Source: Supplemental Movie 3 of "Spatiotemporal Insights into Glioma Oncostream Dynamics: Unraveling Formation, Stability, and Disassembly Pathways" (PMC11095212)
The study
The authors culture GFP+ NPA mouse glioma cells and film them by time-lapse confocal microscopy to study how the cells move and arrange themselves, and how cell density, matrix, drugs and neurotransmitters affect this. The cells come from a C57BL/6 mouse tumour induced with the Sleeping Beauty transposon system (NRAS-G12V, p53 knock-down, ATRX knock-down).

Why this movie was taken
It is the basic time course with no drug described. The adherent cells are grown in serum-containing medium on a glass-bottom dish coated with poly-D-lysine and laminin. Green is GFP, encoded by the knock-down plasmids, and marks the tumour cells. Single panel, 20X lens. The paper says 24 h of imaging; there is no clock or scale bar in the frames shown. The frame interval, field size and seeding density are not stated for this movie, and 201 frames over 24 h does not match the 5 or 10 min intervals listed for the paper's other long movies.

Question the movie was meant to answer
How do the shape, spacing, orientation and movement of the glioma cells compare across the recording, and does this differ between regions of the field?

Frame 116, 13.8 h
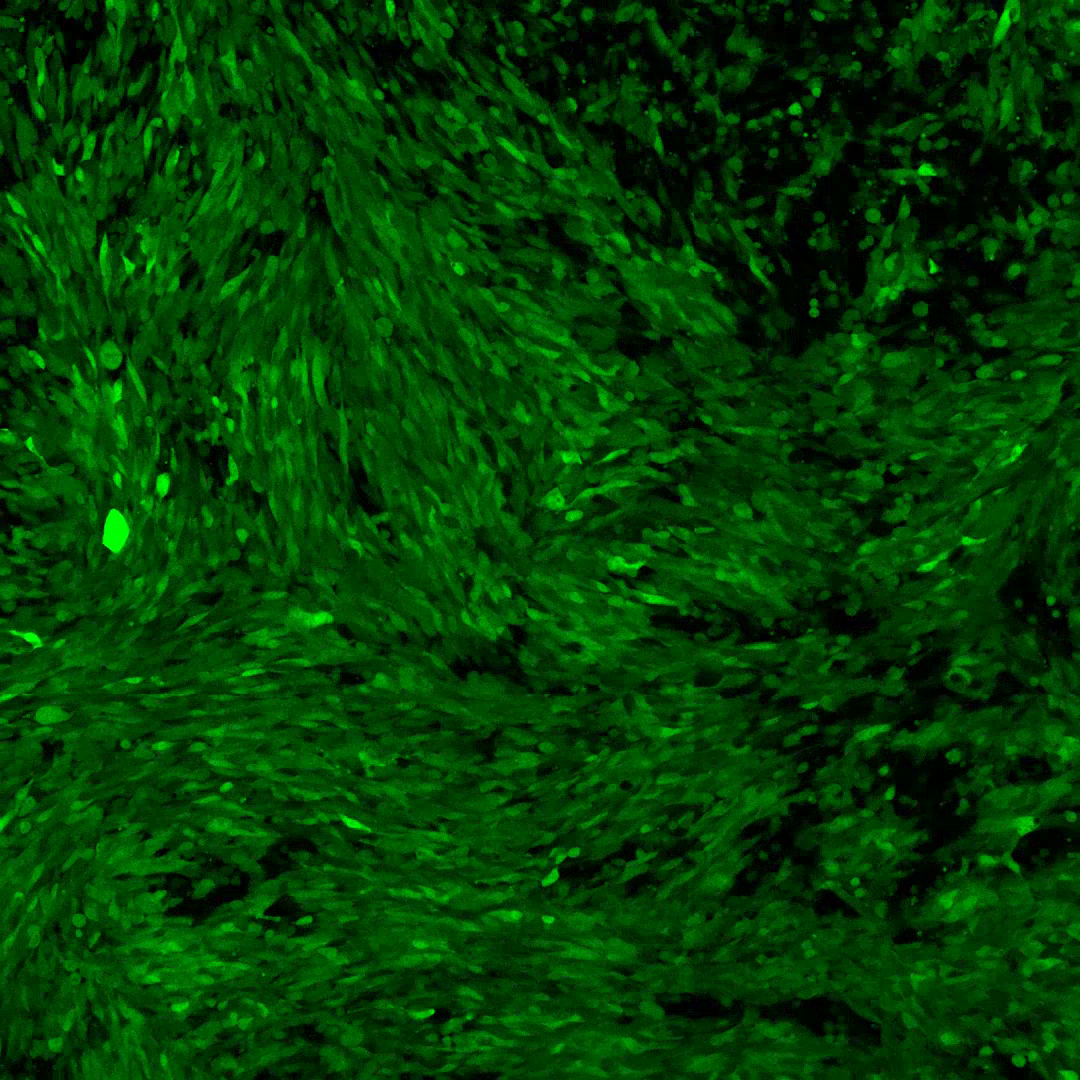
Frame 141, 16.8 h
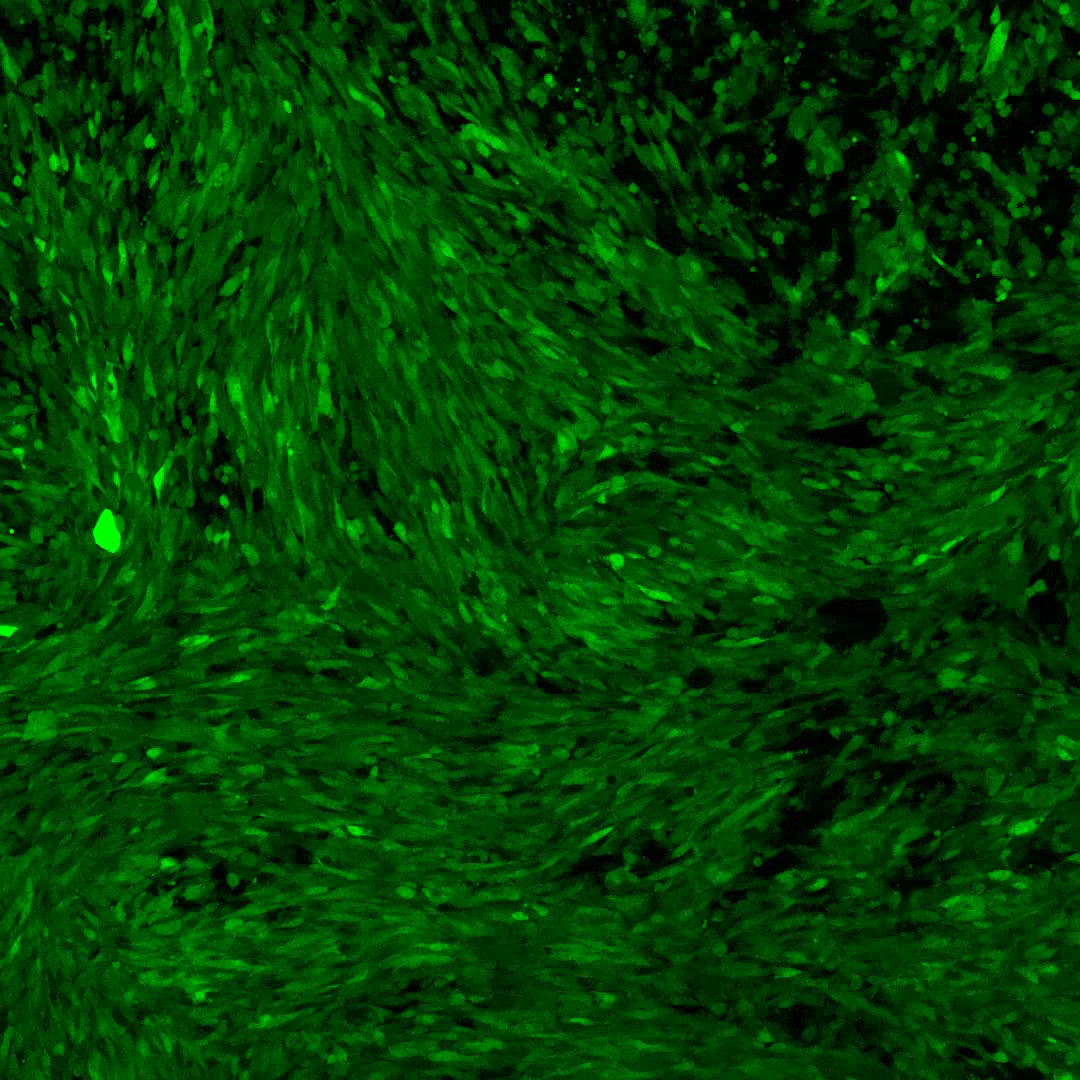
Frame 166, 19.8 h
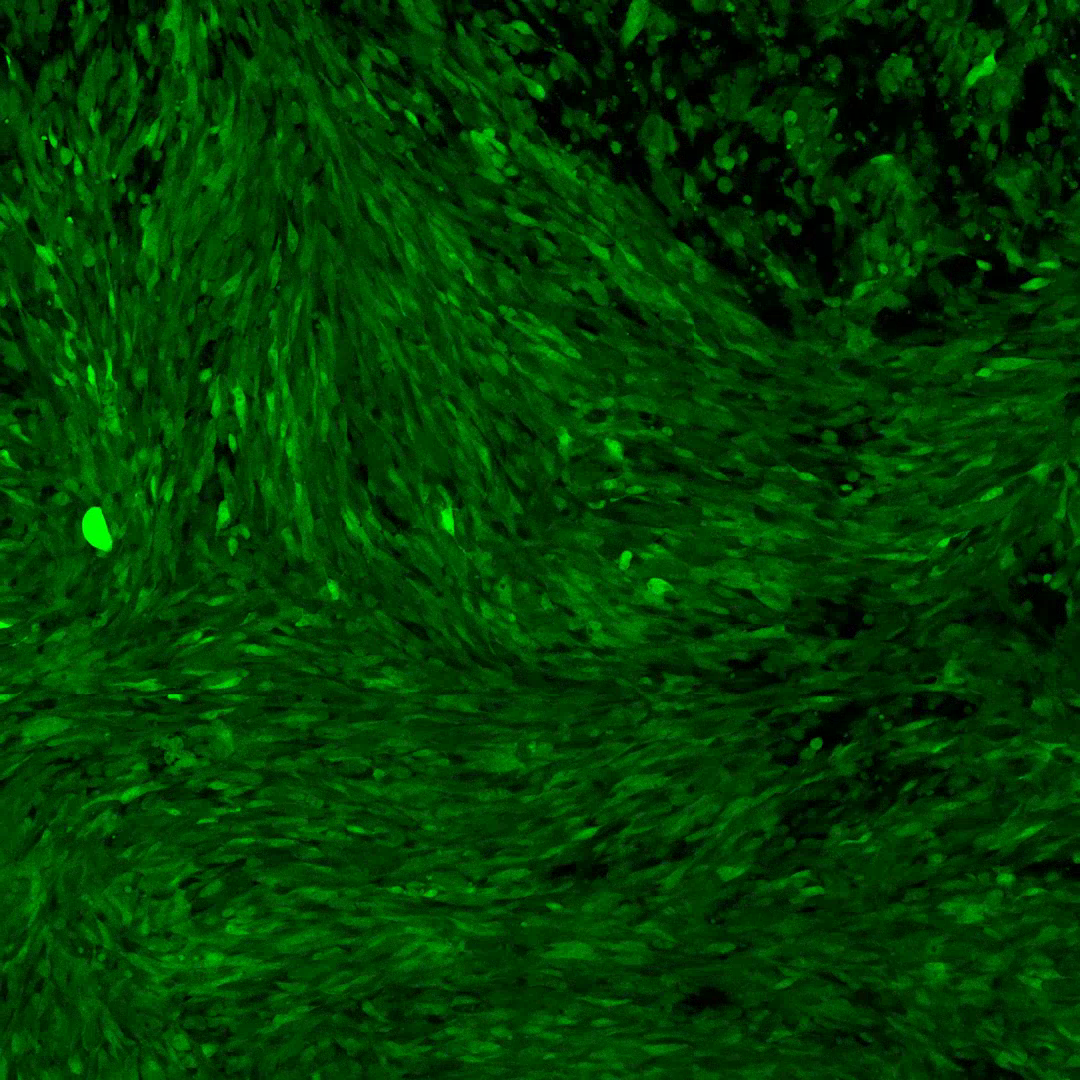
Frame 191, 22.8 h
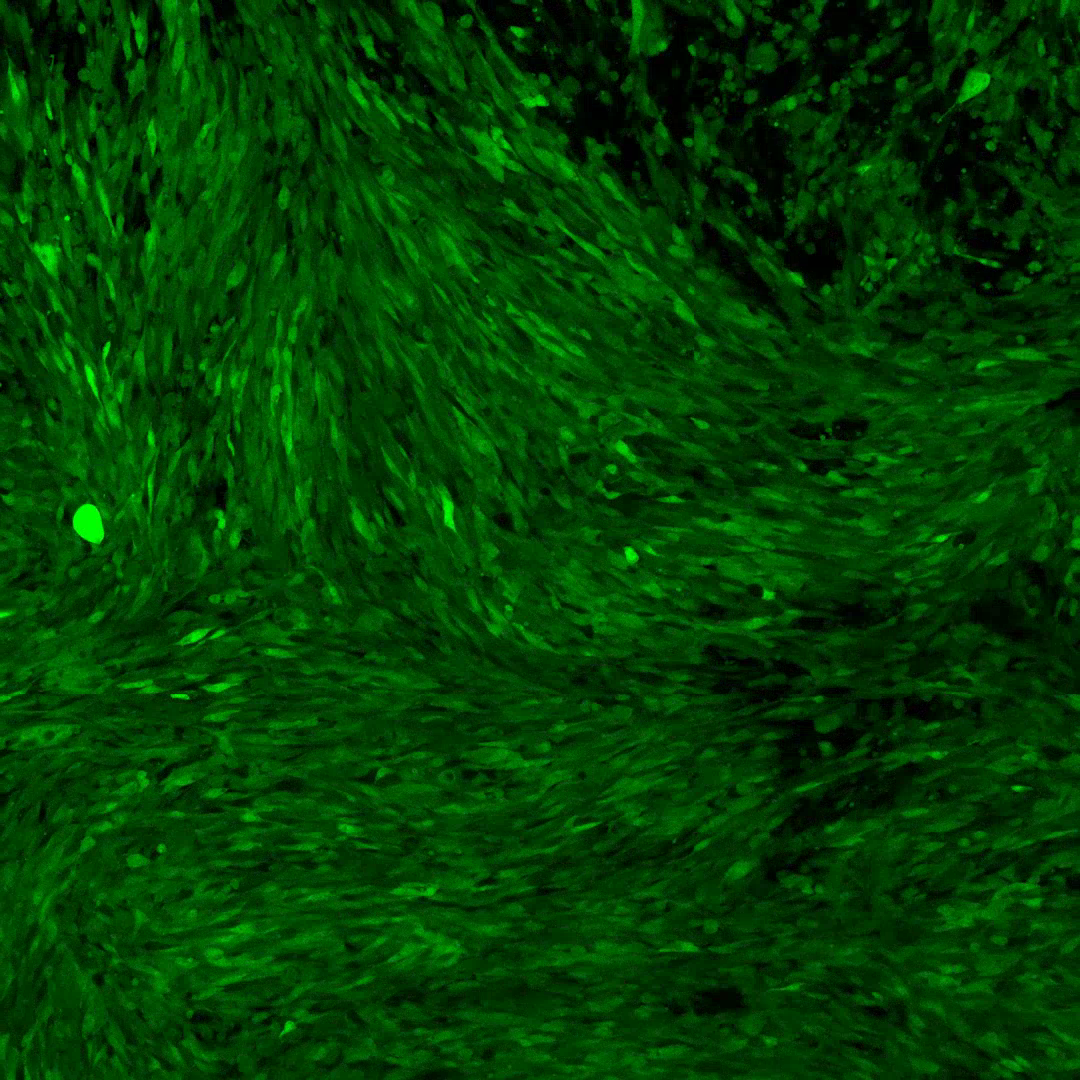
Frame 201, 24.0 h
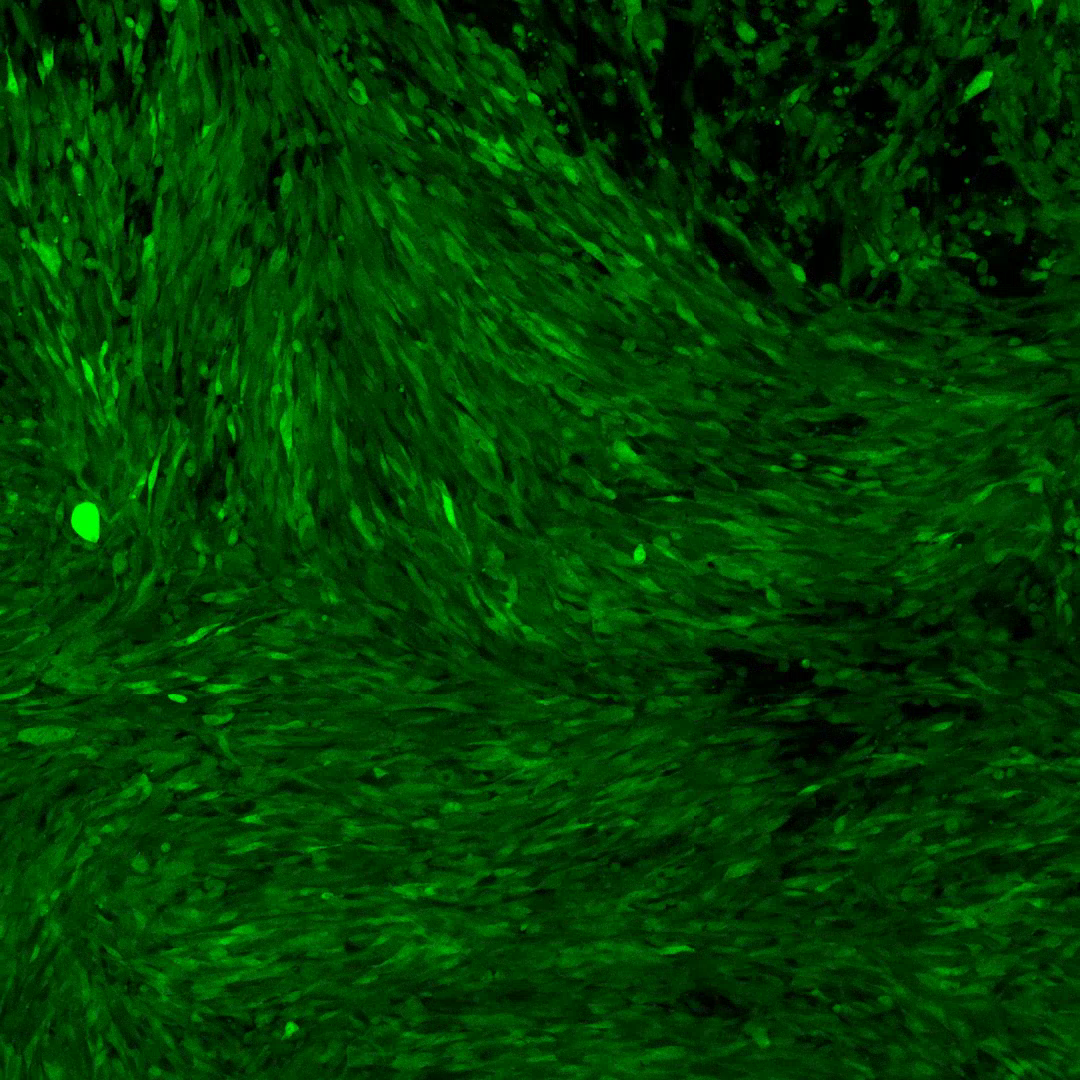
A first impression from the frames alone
A broad, smooth polygonal body appears in a dark pocket of the packed sheet, then gives way to a lumpy cluster. Seen: a small dark pocket opens among aligned spindles by 17.8 h; a uniformly pale, angular body much wider than its neighbours sits in it at 18.5 h and looks larger at 19.2 h. By 19.8 h the spot holds a textured, lumpy cluster, and by about 22.6 h the sheet has largely resealed. The notes do not mention it. Inference: it could be a giant cell rounding up and dividing into several products, a dying or swelling cell being extruded, entosis, or overlapping cells. A multi-product division of a polyploid cell would be notable in p53-deficient, ATRX-deficient glioma cells, but GFP alone cannot show it.

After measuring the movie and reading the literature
A giant glioma cell splits into three bodies
In a packed sheet of mouse glioma cells, one cell with about four times the area of an ordinary dividing cell rounds up and abruptly splits into at least three bodies instead of two, which looks like an abnormal multi-way cell division rather than death, although DNA was not labelled and the later fate of two of the three bodies cannot be followed.

What cannot be tested comes first. The movie has only cytoplasmic GFP, in one optical section, so chromosomes, spindle and lasting separation of the products are not seen. A dark chromosome bar that shows in an ordinary metaphase cell was looked for in the giant cell and not found.

The event itself is real. A broad, flat, pale cell lies in the aligned band on the left (x about 170, y about 745) from about frame 127. From frame 149 it pulls in, and by 155-158 it is a compact, even polygon of about 600 px. Nine ordinary two-way divisions in the same movie measure 100-192 px, so it is about four times larger. It stays compact for about 15 frames against 4-10. Between frames 164 and 165 it constricts, blebs for a few frames, and by 173 has become three distinct bodies, with a fourth possible. The gaps are real: brightness between the bodies drops to 0.32-0.69, while along the intact parent it never falls below 0.87.

What happens next is only partly visible. One of three products becomes a spindle along the band. A second flattens and may join the end of the first by about frame 182; the third becomes a teardrop and is lost against a bright neighbour. No bright condensed debris appears.

The best reading is a multi-way mitotic division of a giant cell (about 0.8), because rounding, sudden furrowing, brief blebbing and respreading follow the order seen in the nine ordinary divisions. That three lasting cells result is no better than 0.4. Apoptosis is the main rival (about 0.1).

Two neighbouring large cells in this movie also round and become lobed, but the end state of one is unclear. Of four other movies, one has a tentative case. No rate and no genetic cause is claimed.

The paper uses this movie for paths, speeds and alignment only: the text passages, Figure 4 and Figure S3-A say nothing of division, and the site falls outside the three analysed zones. Undrugged multipolar mitosis is known in human cells, and giant cell glioblastoma is enriched for TP53 and ATRX mutations. What is left is a single live example in a mouse glioma line with p53 and ATRX knocked down: an ordinary kind of abnormality in a new setting. H2B and membrane labels with z-stacks would settle it.

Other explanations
1) Apoptosis with blebbing and fragmentation: for, long rounding, blebby fragments at 166-168, and two products lost from view; against, blebs settle, no bright condensation, upper-left product elongates in the band. About 0.1. 2) Separate cells overlapping or sliding: against, one smooth even outline for about 10 frames that breaks in one interval. About 0.04. 3) Floating body passing through the section: against, it forms from a flat cell already in the sheet. About 0.03. 4) Entosis or release of engulfed cells: no inner outline or vacuole before splitting. About 0.03. 5) Transient multi-way furrowing followed by regression to fewer, multinucleate cells: a variant inside the mitotic reading, about half of it; the possible rejoining of the upper two products at about frame 182 favours it.

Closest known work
Nearest opened: PMC13325660, spontaneous tripolar mitosis in MCF10A at about 1-2%, 99.4% of those cells surviving, cytokinesis failure discussed. Same: undrugged multi-way division. Differs: mammary cells, DNA dye, large numbers. PMC2289843 (opened): H2B/GFP time-lapse of tri- and tetrapolar mitoses in human transformed cells, with longer metaphase than bipolar ones; same form and same delay, differs by labelled chromosomes and cell type. PMC7212869 (opened): giant cell glioblastoma enriched for TP53 and ATRX mutations; fixed human tissue, no live division. PMC9957731 and PMC6721694 (abstracts only): long time-lapse of polyploid giant cancer cells and of heat-induced multipolar divisions. Left as new: only the setting, one live example in an undrugged NPA mouse glioma sheet; four searches of open titles and abstracts found no earlier one.

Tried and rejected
Detection script in a check gave no output, replaced by a check. Automatic division tracker found only 7 divisions in frames 100-199, so it misses most and no rate is claimed. Chromosome figure in the giant: not resolved. Threshold areas after frame 158 leak; watershed used, whose product outlines are poor at frames 169 and 171. Circle-integrated GFP as a conservation test: spoiled by the bright neighbour. My first statement that (77,661) merges back into one cell is withdrawn: frames 124-138 show an unclear outline. Most large compact bodies in other movies were migrating, bright or engulfing cells.

